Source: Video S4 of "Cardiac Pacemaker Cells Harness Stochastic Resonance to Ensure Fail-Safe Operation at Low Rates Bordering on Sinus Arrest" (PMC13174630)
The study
The authors ask how mixed signals in SAN cells, including subthreshold signals in non-firing cells, contribute to heartbeat generation. They image calcium in intact mouse SAN tissue, record from isolated rabbit SAN cells given sine-wave or noise currents, and run numerical models.

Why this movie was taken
It is part of the basic description of calcium signals in intact, untreated SAN tissue at single-cell level. Two mouse preparations are stacked: SAN #5 (top) and SAN #6 (bottom). The image is greyscale; the tissue is loaded with the calcium indicator Fluo-4 (stated for the companion video; presumably the same here), brighter when calcium rises. The text says a high-speed sCMOS camera was used. Green boxes, drawn by the authors, mark the places to watch. Scale bars 50 µm in each panel. The upper video was sampled at 30 fps until frame #160; the rate for the lower one is not available to us, and no clock is printed.

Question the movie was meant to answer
What calcium activity, if any, occurs inside the boxed areas, and how do its size, timing and position compare with the surrounding tissue?

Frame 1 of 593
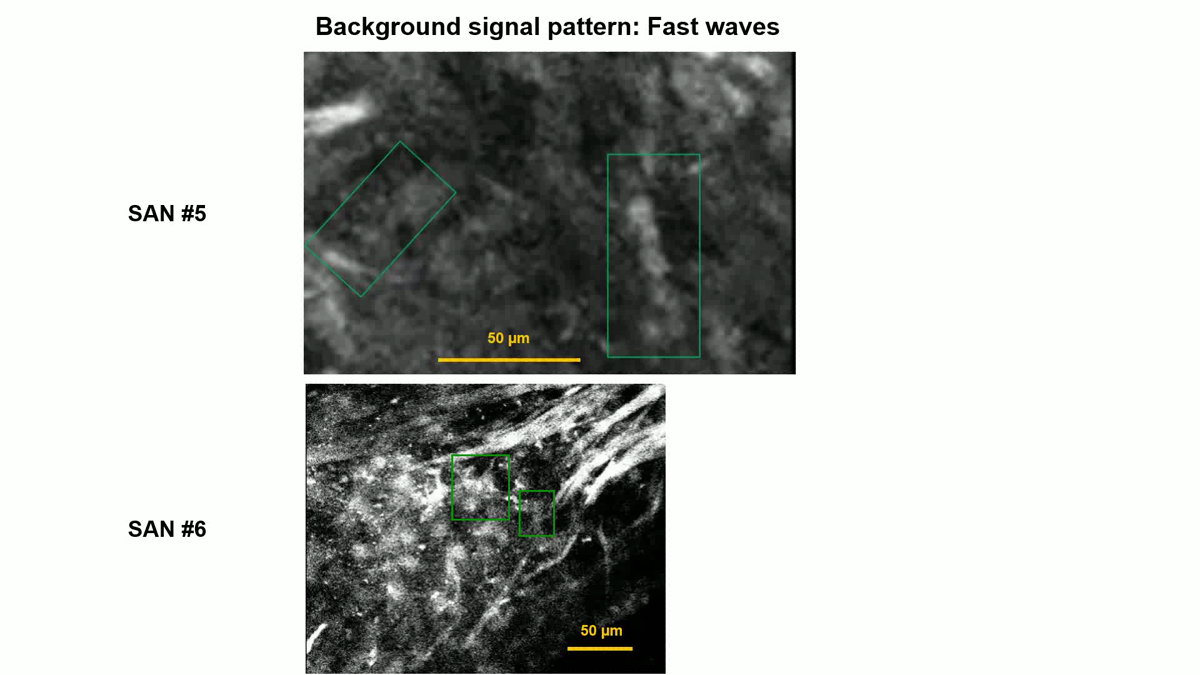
The sinoatrial node is a meshwork of small pacemaker cells, coupled to varying degrees by gap junctions and threaded with connective tissue, nerves and other cell types. In a firing pacemaker cell, ryanodine receptors on the sarcoplasmic reticulum release calcium locally late in diastole. The sodium-calcium exchanger turns that release into inward current which, with HCN and calcium channel currents, brings the membrane to threshold. The action potential then raises calcium throughout the cell, and SERCA pumps it back. Other work shows that some nodal cells release calcium without firing, and the movie tests whether the boxed sites carry such activity, which the authors' title calls fast waves.

In SAN #5 most cells are dim, consistent with low calcium between beats. One elongated structure in the right box, roughly 30 µm long and cell-like, is brighter, while the tilted box is mostly dim apart from a short streak at one end. In SAN #6, a patchy meshwork of presumed nodal cells borders brighter parallel strands, perhaps atrial-type muscle or other fibres, with the boxes near that border. One frame cannot separate a calcium rise from uneven Fluo-4 loading or resting fluorescence, so no wave can be claimed yet.

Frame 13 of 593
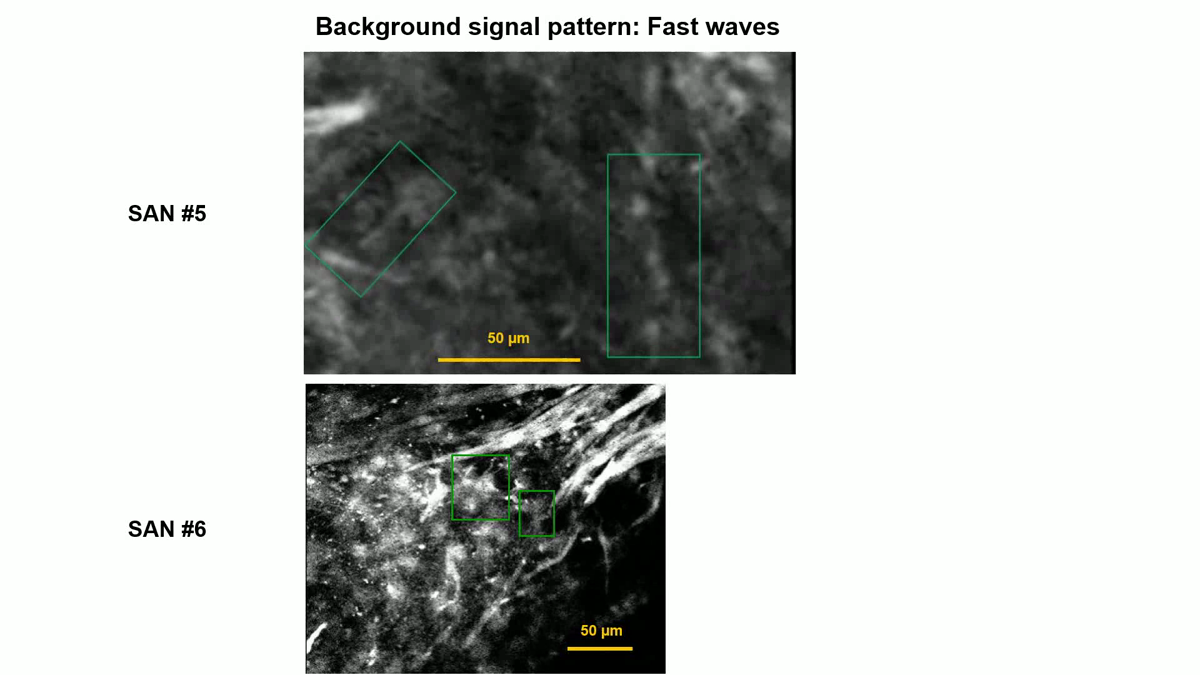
The pacemaker tissue in SAN #5 fires one near-synchronous beat. Calcium rises across almost the whole field at frame 4, is well into decline by frame 7 and is near its diastolic level by frame 9-10. That abrupt, shared rise fits an action potential opening L-type channels and triggering ryanodine receptors in coupled cells; the slower fall fits removal by SERCA and sodium-calcium exchange.

The elongated cell-like structure in the right box was bright before this rise but is much dimmer after it, so its earlier brightness was largely calcium rather than fixed dye loading. A compact site near its middle lights at frames 8-9, while the tissue is still recovering, and at 13 a second site lights about 18 µm along its longer arm. These suggest local release out of step with the beat, but do not yet trace a wave. A weak spot next to the streak in the tilted box at 9-12 may be similar.

SAN #6 is also in a shared transient: its strands and meshwork peak near frame 6 and then decline. In the larger box a branched cell, roughly 40 µm across, is far brighter than this shared rise, and its calcium breaks into smaller patches as it fades. A weak signal in the smaller box fades too.

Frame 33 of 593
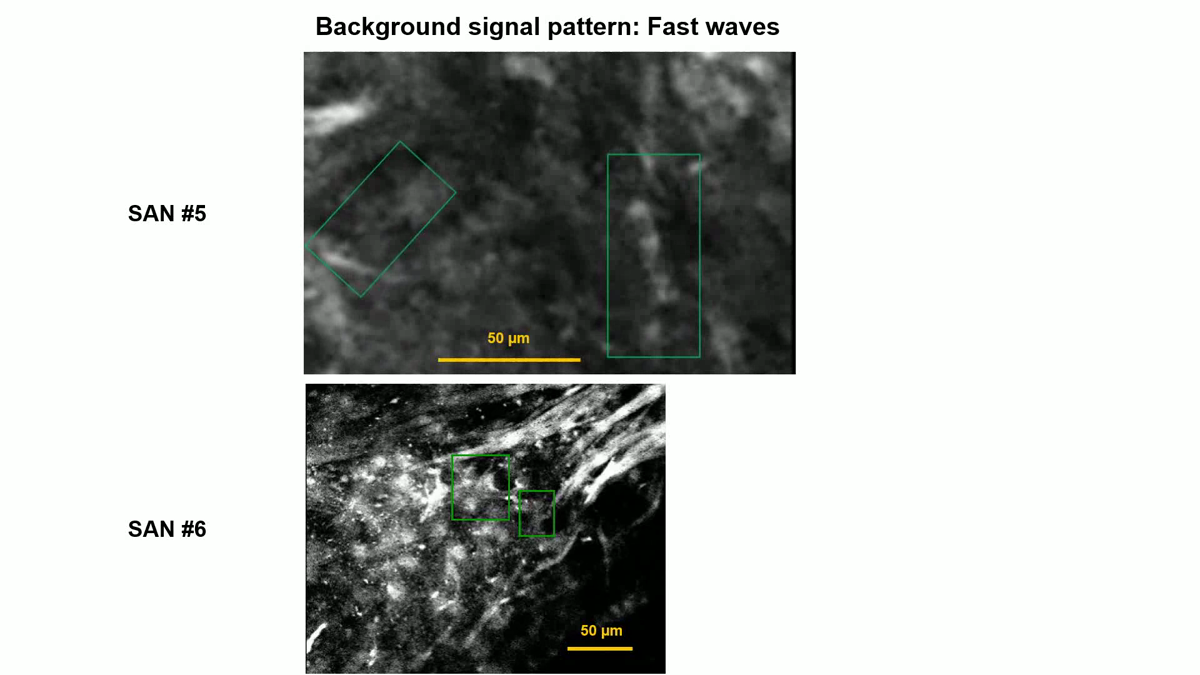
The cell in SAN #5's right box releases calcium between beats as a wave that starts in its longer arm. The site lit at 13, about 18 µm from the middle site, splits into two fronts by 14; by 18 they are about 17 µm apart, so each moves at very roughly 50 µm/s if movie frames match 30 fps. The middle site releases separately at 14-17. The whole field fires at 19, about 15 frames after the first beat. The cell is dim by 26, then at 28-29 a new source lights about 11 µm from the middle site and its front moves roughly 7 µm toward the arm's end by 33, while the middle site's calcium creeps the other way.

The shift of origin between cycles suggests that several ryanodine receptor clusters can start a wave once the beat's refractoriness and store depletion have worn off. Whether this helps trigger the beat is not shown.

The tilted box holds a second, fainter cell: weak release appears at one end at 26-28 and at the other at 30-33.

In SAN #6 the shared calcium is back at diastolic level by about 20, while the branched cell keeps a small, shrinking patch in its body.

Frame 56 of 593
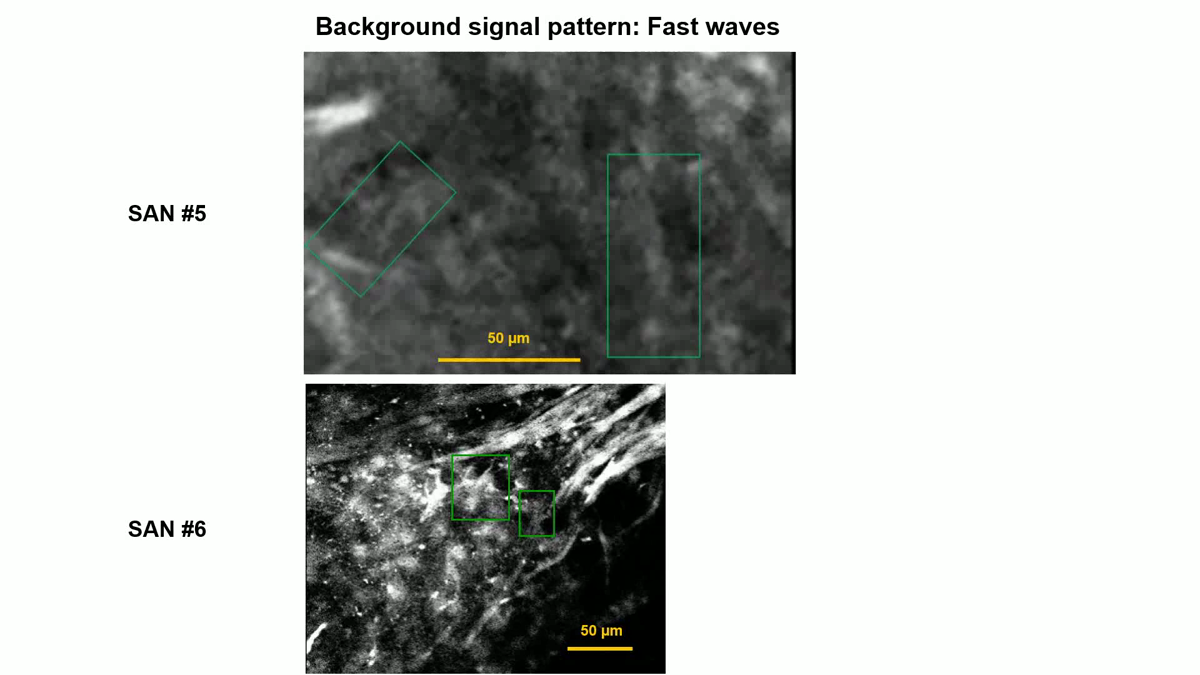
The cell in SAN #5's right box repeats its diastolic release, now at shifting sites within one cycle. The tissue fires at 35 and the cell is dim at 40-43. A compact patch, under 10 µm, then lights at its middle site at 44-47 and is gone by 48. From 49 a stretch along the longer arm and a spot on the other side of the middle site are bright while most neighbours stay dim. This could be release spreading both ways, but the quiet at 48 fits separate clusters of ryanodine receptors firing in turn. The tissue fires again at 52; a strip along the cell's line brightens too, so it probably shares the beat, though out-of-focus neighbours may contribute.

The fainter cell in the tilted box releases at its centre at 43, then along one arm, reaching that end by 50, roughly 17 µm in seven frames.

SAN #6 fires a shared beat from 41, seen in strands and meshwork together. The branched cell in the larger box behaves differently: separate spots on its processes at 44-50 spread inward and merge across the body by 54-56, after shared calcium has fallen. This looks like recruited store release rather than an abrupt whole-cell action potential. The smaller box's cell also peaks late, near 49.

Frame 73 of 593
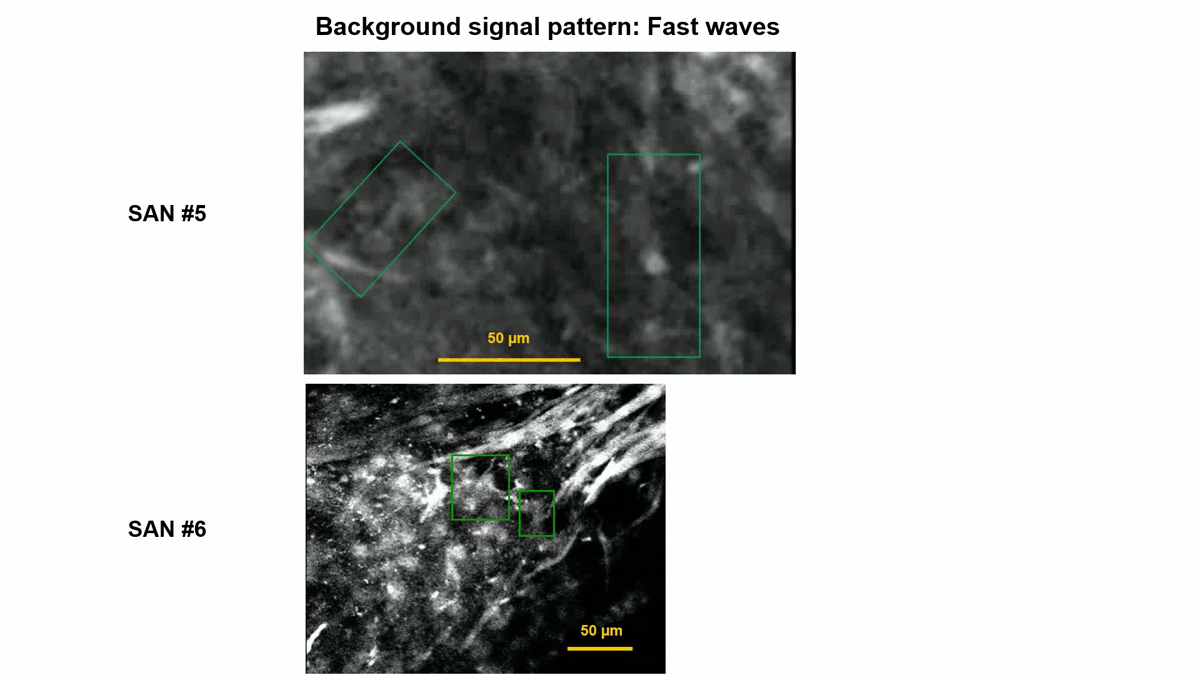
The cell in SAN #5's right box runs another release cycle with two starting points. The middle site lights at 58-61. While it is still bright, a separate patch appears at 61 about 14 µm away in the longer arm, with a dim gap between them; by 64-66 this patch has spread toward the arm's end, and spots lie on the other side of the middle site. Within the arm, calcium diffusing to neighbouring ryanodine receptors explains the spread, but the gap argues against one wave leaving the middle site. The tissue fires at 67, about 15 frames after the last beat, and the middle site is releasing again by 72-73.

The tilted box shows only weak spots around 64-66.

In SAN #6 the branched cell's calcium peaks near 58, filling its body and arms, then contracts to a central hub by 62-66. A shared beat from 63 passes without re-igniting it, so its release sites or store are probably still refractory. By 71 the hub is nearly dark and a spot lights on the process nearest the smaller box. The smaller box's cell responds again, peaking near 73, roughly nine frames after its surroundings.

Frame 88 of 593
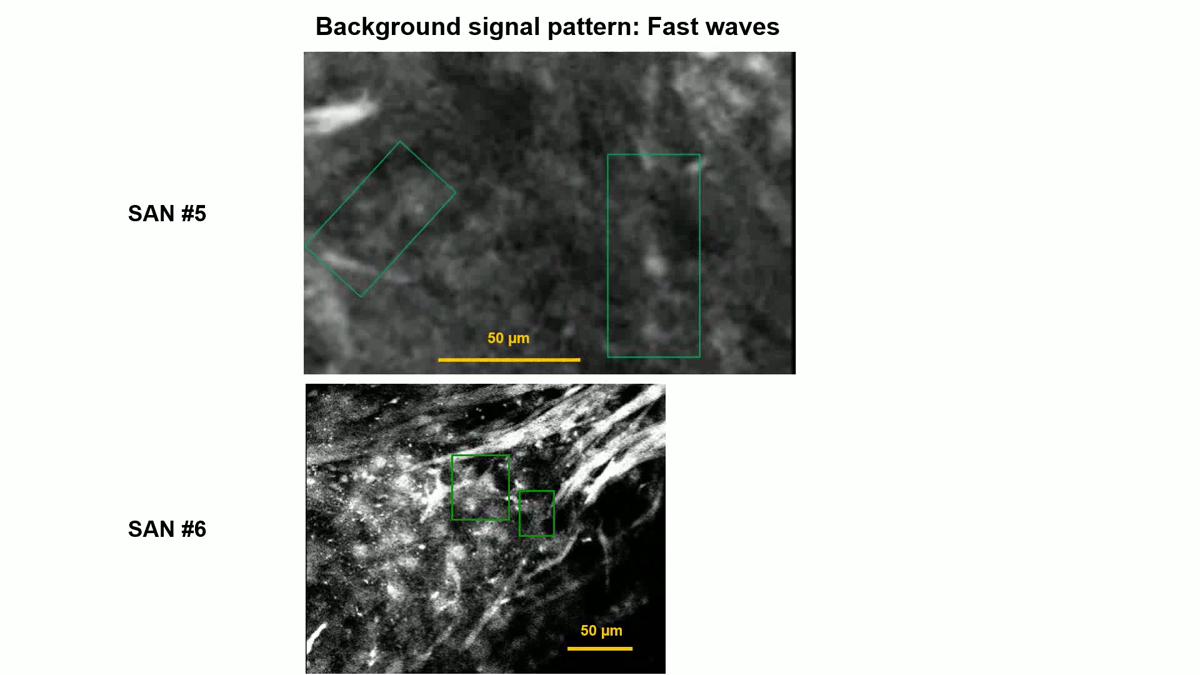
The cell in SAN #5's right box produces its clearest two-way wave so far, and it starts well away from the middle site. At 74-76 a patch lights about 22 µm along the longer arm while the middle site, lit since 72, is fading. By 77 the patch has split into two fronts, and by 81 they are about 18 µm apart, one near the arm's end and one running back toward the middle, each at roughly 50 µm/s if 30 fps holds. That is near the lower end of the 50-100 µm/s reported for isolated mouse ventricular cells [PMC13754233], and fits calcium recruiting ryanodine receptors in both directions. The middle site releases again at 80-81, about eight frames after its last release.

The tissue fires at 82, and the middle site is active again by 87-88.

The fainter cell in the tilted box releases at one end at 78-81, clearly before the beat.

In SAN #6 the spot on the branched cell's process persists to about 84 and fades, and the opposite process lights from 82. The smaller box's cell is back to rest by about 82. A new shared beat starts at 88.

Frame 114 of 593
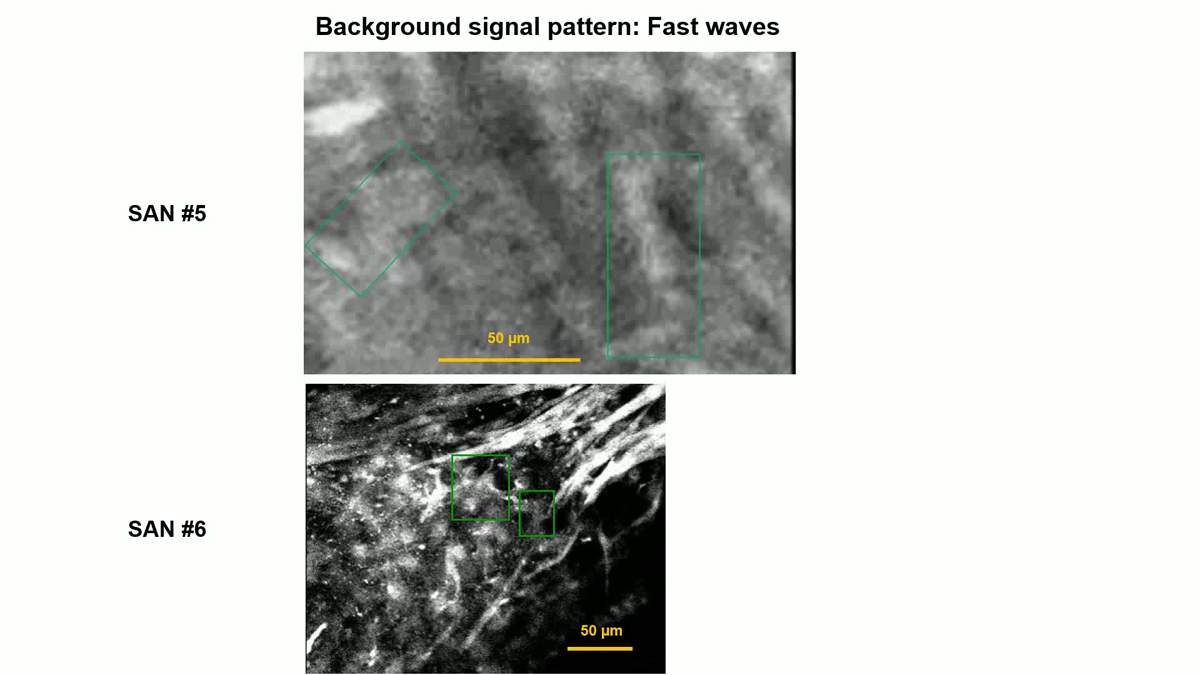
The tissue in SAN #5 beats on time even when the cell in the right box fails to launch a wave. After the middle site's release at 88-91, that cell stays nearly dark at 92-95, with only a weak restart at 96, yet the field fires at 97, again 15 frames on. That argues against this cell's wave setting the rhythm by itself.

The next cycle is fuller. The middle site lights at 105-106, and a separate patch appears at 107 about 11 µm along the longer arm, across a dim gap; it widens in place to 111, and by 112 its outer edge is about 6 µm further on while the middle site fires again. Local recruitment of ryanodine receptors fits each part. The tissue fires at 114.

The tilted box's cell releases at its centre at 106-108 and along one arm at 112-113.

In SAN #6 the branched cell ignites again with the shared beat at 88. Calcium starts in its processes and upper body, fills the cell by 98-100, after shared calcium has fallen, and retreats to one process by 110. The beat at 111 evokes no new body-wide release, so large events have now followed alternate beats. The smaller box's cell peaks near 97.

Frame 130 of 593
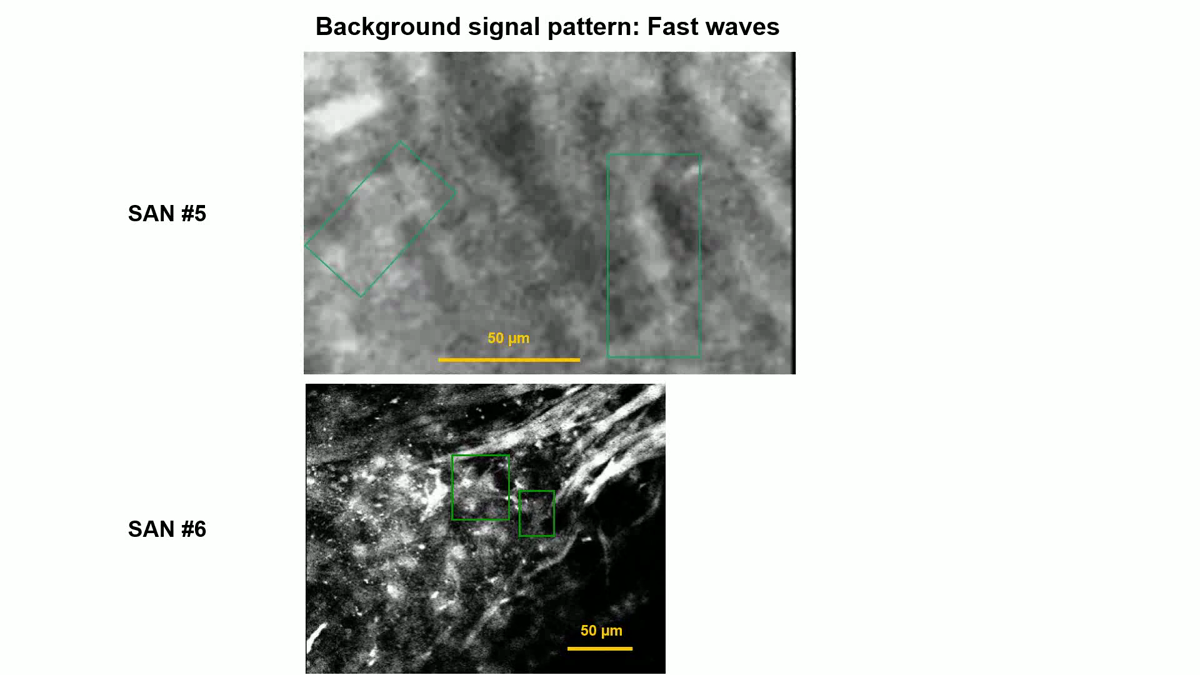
The cell in SAN #5's right box ends this cycle with near-simultaneous release along much of its longer arm. The middle site fires at 120, six frames after the beat at 114, and its calcium creeps away from the long arm, about 10 µm by 126. A separate patch lights near the long arm's far end at 125-126. By 127 a stretch of about 25-30 µm is bright while neighbours stay dim. A front moving at roughly 50 µm/s would cover only a few micrometres in that time, so several ryanodine receptor clusters in a refilled store probably ignited almost together. In mouse ventricular cells at high calcium load, regions likewise fire ahead of the front [PMC13754233]. The tissue fires at 129.

The tilted box's streak persists through diastole, so it is probably structural; weak release appears beside it at 121-124 and along one arm at 126-127.

In SAN #6 the branched cell is mostly quiet. A spot on the process nearest the smaller box fades by 124, while calcium in the opposite process moves about 10 µm inward from 122 to 130 and reaches the hub. The smaller box's cell peaks near 119, then fades.

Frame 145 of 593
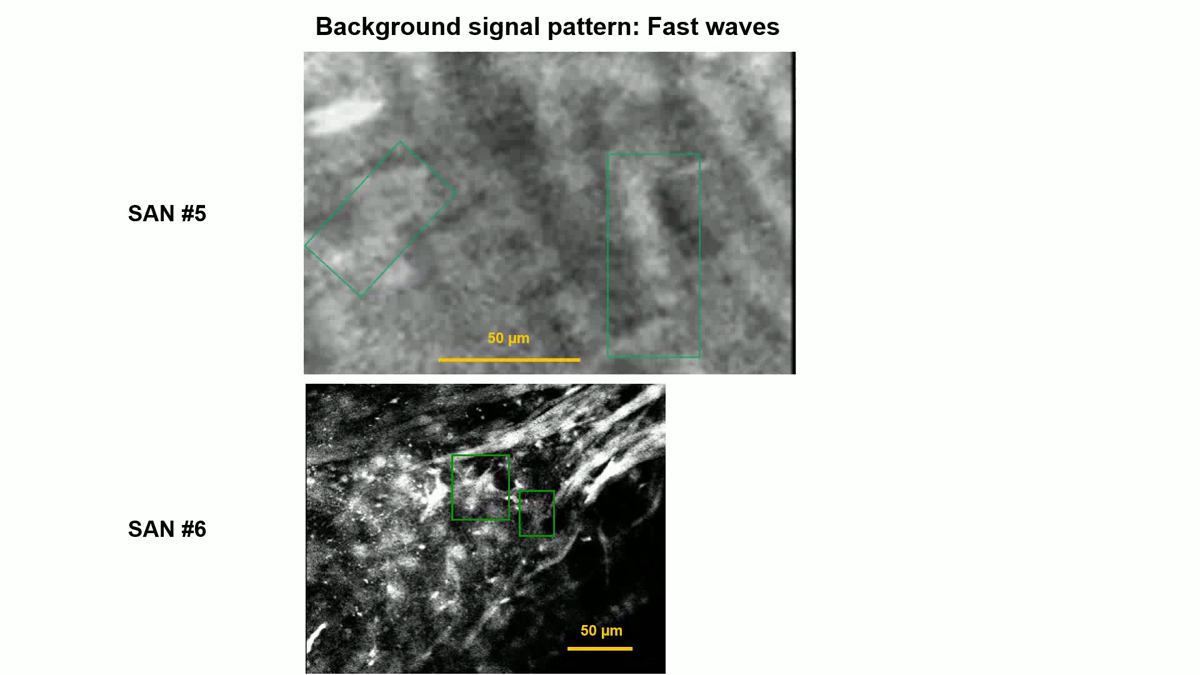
The cell in SAN #5's right box runs one more release cycle, in which spread goes mainly away from the longer arm. As SERCA and sodium-calcium exchange clear the beat that began at 129, the middle site lights at 135-138. From 139 to 143 its calcium moves about 10 µm toward the cell's shorter end, roughly 60 µm/s if 30 fps holds, fitting sequential ryanodine receptor recruitment. The longer arm stays dark until a separate patch lights near its inner end at 141, then brightens over roughly 15 µm at 143-144, just as the tissue fires at 145. The middle site restarted six frames after the beat, so the beat resets it only loosely.

The tilted box's streak is missing at 133 yet clear from 135, because contraction shifts this tissue by up to about 2-3 µm. Between beats, where motion is negligible, the faint cell there releases at 139-143.

In SAN #6 the branched cell's hub is already lit at 130-132, before the shared beat at 133. It then brightens and spreads into the processes, peaking near 143 as shared calcium falls. Its release therefore does not simply follow the beat. The smaller box's cell is also brightening, near its peak by 145.

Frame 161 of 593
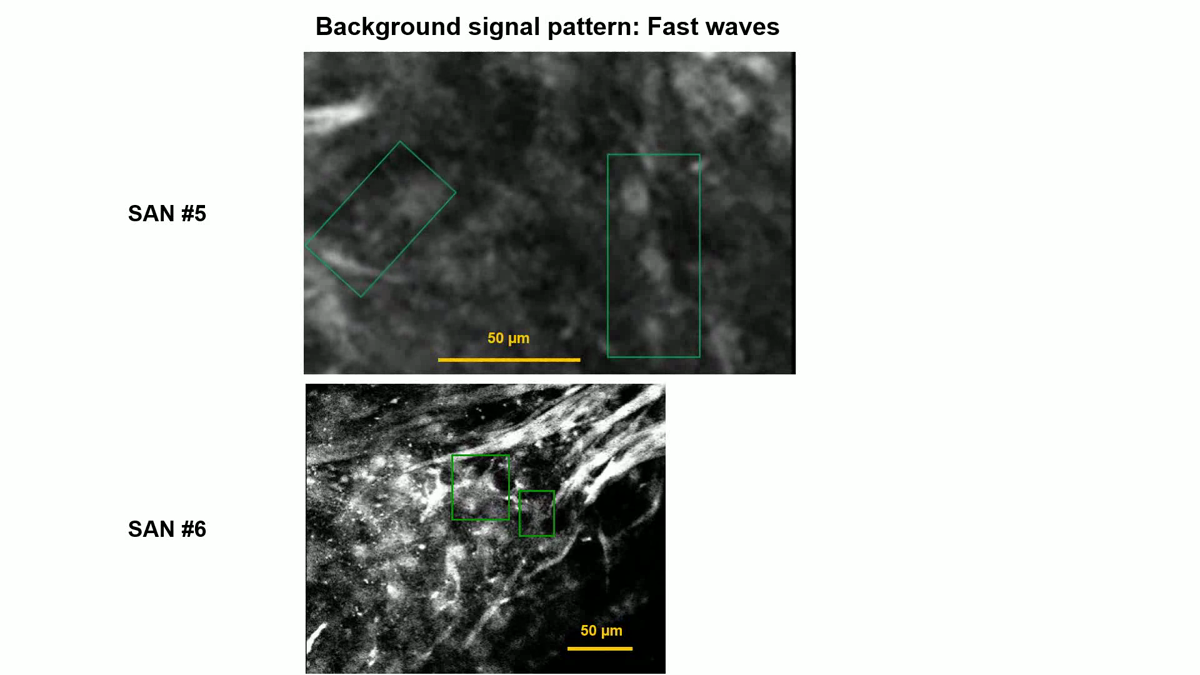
The cell in SAN #5's right box fires from two well-separated sites before the next beat. After the beat at 145, its middle site is bright at 150-153, about five frames on, and that calcium then moves about 12 µm toward the shorter end by 155-157. At 158 the middle site is bright again and a patch lights at the same time about 24 µm away in the longer arm. The stretch between them is dark, so the far patch is an independent origin rather than the arrival of a wave. By 160-161 it has widened. The middle site probably recovers within about five frames. The tissue has not fired by 161, although a beat is about due.

The tilted box's cell releases at its centre at 153 and along one arm at 158-159, again before the beat.

In SAN #6 the branched cell's calcium drifts from the hub across to the far side of its body at 146-154 as it declines. The shared beat from 156 does not re-ignite the body; only one process lights at 158-160, probably because the cell's stores or receptors have not recovered. The smaller box's cell fades by about 155.

